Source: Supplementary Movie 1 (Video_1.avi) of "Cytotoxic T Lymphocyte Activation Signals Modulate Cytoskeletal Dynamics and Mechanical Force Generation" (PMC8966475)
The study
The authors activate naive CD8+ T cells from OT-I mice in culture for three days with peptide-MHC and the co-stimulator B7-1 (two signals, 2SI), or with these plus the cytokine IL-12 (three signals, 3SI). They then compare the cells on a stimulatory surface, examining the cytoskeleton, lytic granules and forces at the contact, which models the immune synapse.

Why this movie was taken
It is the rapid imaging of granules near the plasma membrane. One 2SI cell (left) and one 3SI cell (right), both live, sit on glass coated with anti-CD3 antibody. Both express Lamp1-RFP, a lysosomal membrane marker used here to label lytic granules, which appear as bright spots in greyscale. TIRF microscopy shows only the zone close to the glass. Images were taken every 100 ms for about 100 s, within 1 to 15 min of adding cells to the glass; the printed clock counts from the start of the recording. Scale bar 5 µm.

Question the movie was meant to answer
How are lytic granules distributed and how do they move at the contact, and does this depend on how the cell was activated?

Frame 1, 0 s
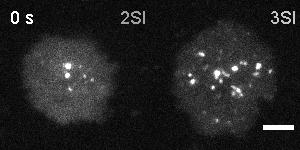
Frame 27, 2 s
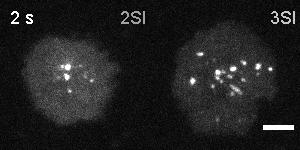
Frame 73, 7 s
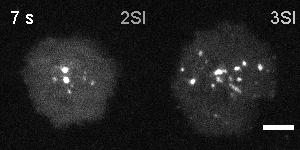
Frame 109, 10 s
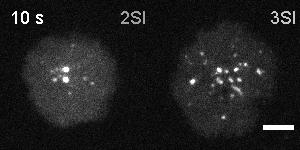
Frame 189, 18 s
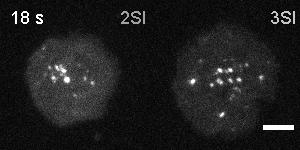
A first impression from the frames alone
A long-held granule blinks once, stays bright while the central granules dim, then vanishes abruptly. Seen: the granule keeps nearly the same place from the start. The notes record it losing over half its signal near 14 s and regaining it about 0.4 s later, without its neighbours changing. At frame 428 it is still the brightest granule in the cell, although central granules that matched it at 0 s are now faint. It is gone by frame 457, and the notes place the loss within about 0.2 s, with no sideways travel and no visible Lamp1 cloud. Inference: uniform bleaching would not favour one granule, so it may have moved closer to the membrane or gained Lamp1 while the central granules lifted away. The blink suggests a lateral tether that lets the granule leave and return. The final loss could be fusion or a longer version of the same excursion. Display saturation at the start could hide some of its bleaching.

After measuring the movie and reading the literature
A motionless bright spot blinks once, then vanishes
In one killer T cell, one bright spot labelled as a killing granule stayed nearly as still as an object fixed to the glass for 43 seconds, kept its brightness, dipped once for about half a second or less, and then vanished within a fifth of a second with no detectable spread of label into the membrane.

A cytotoxic T cell delivers killing granules through its contact with a target. Most Lamp1 spots in this movie wander and flicker. One, near the left margin of the IL-12 cell, does neither for 43 s. I confirm the first reader's description. What the spot is cannot be settled here: no second marker, height measurement or untransfected control exists, and no other movie carries Lamp1.

The result is one spot in one cell. Its centre is clipped by the display, so I measured rim pixels that never saturate. They stayed at 53 units while the surrounding haze fell by about a third. Keeping brightness is not special: 16 of 43 other long tracks did. Its steadiness is: none of the 43 came near its 8% variation. Six of its eight 5 s windows were stiller than all 371 windows from other spots, and all eight were stiller than 70 windows of similar brightness.

At frames 137 and 139 it lost at least 60% of its signal, and by frame 141 it was back. The brightest neighbours did not change. One dimmer copy shifted by about 90 nm describes the dim image, although its shape also allows two overlapping objects. A search of 105 tracks gave two other candidate dips, so blinking alone is not unique. At frame 431 the spot was gone, the deepest of 19 abrupt drops among 6,778 bright detections. A synthetic cloud of membrane label added to those frames was easily recovered at ordinary diffusion rates; the real frames hold none above noise. Full fusion is unlikely. Release of soluble content is untested.

The idea that this granule moved closer or gained Lamp1 is not shown. Central granules dimmed, but they also moved about 2 micrometres, and the whole cell bleached.

I favour, weakly, a granule held at an adherent spot and then withdrawn. Human CTL granules are known to rest almost as still as fixed beads for tens of seconds without fusing (PMC4546685). A stable particle under the cell remains a serious rival: it would explain the steadiness and the indifference to actin flow. Against it, no fixed bright particle was found outside the cells in this movie.

The paper shows the spot in Fig. 2A but does not follow it. Fig. 2F contains a detached group of about five nearly still 3SI tracks and none for 2SI, apparently without comment. This spot's speed would fall among them, which is my inference. The practical lesson is to ask what such stationary tracks are before counting them as slow granules.

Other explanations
1. Full fusion delivering Lamp1 to the membrane (about 3%). Positive control: a synthetic cloud of 6,000 units added to the real post-loss frames is recovered at 0.2 and 0.4 s as 5,716 and 5,487 (D = 0.3 square micrometres/s) or 4,698 and 3,253 (D = 1); real values are -212 and -96, null SD 289. At D = 3 the test fails by about 0.6 s. Release of a soluble fluorescent product is not excluded.
2. Two overlapping objects, one blinking out (about 10% for the blink). For: rim survival is uneven (about 0.7 NW, 0.0-0.1 NE) and the dim image is elongated at right angles to the bright one. Against: one shifted dim copy fits to noise (1.02 against 1.33 unshifted), and both would have to vanish together.
3. Fast sideways exit (about 5%). Against: in frame 431 the only new spot within 40 px is a marginal one (15 units, 5 px away), not found in frame 433; the skipped frame 430 limits this.
4. Photoblinking or one-step bleaching (under 5%). Against: extended object; dim image shifted.
5. Focus, frame or splice artefact (under 3%). Against: brightest neighbours unchanged at the blink; global change at the loss is at the 26th percentile. At the blink it is at the 87-89th percentile, raised but not extreme.
6. Saturation hiding bleaching or jitter (about 5%). Against: flat unsaturated rim; equally bright spots jitter more.

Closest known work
PMC4546685 (opened), nearest: human CTL lytic granules in TIRF, dwell times under 1 s to 239 s, mean 28.5 s for fusing ones; stretches almost as still as fixed beads without fusing, called typical; fusion shown by a brief rise and a cloud. Same: long still residence, no fusion cloud here. Left as new: only the one dip-and-return at the same place and the steadiness, in one spot.
PMC2943471 (opened in part): NK granules in TIRF, 42% immobile in controls. Same: immobile fraction. Different: no dip or abrupt-loss analysis in the passages read.
PMC3349663 (opened in part): chromaffin granules, height from TIRF intensity, undocking. Same: intensity read as height. Different: cell and organelle.
PMC8966475 (source, opened).

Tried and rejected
Gaussian fits to recover the unclipped height settle at the clip level. Scaling the rim to get true peak is unreliable because the dim image is not a scaled copy. A hint of a ring at frame 431 (35.4 at 4-6 px, later baseline about 31, per-frame SD 1.7) was tested as a cloud; integrated excess is within noise. Lack of fading as proof of a foreign particle: weakened, since 16 of 43 other tracks also end bright. Fixed debris outside the cells: searched for, none found. Two static tracks at the scale bar are overlays. Literature searches on TIRF debris and kiss-and-run gave no lytic-granule match.

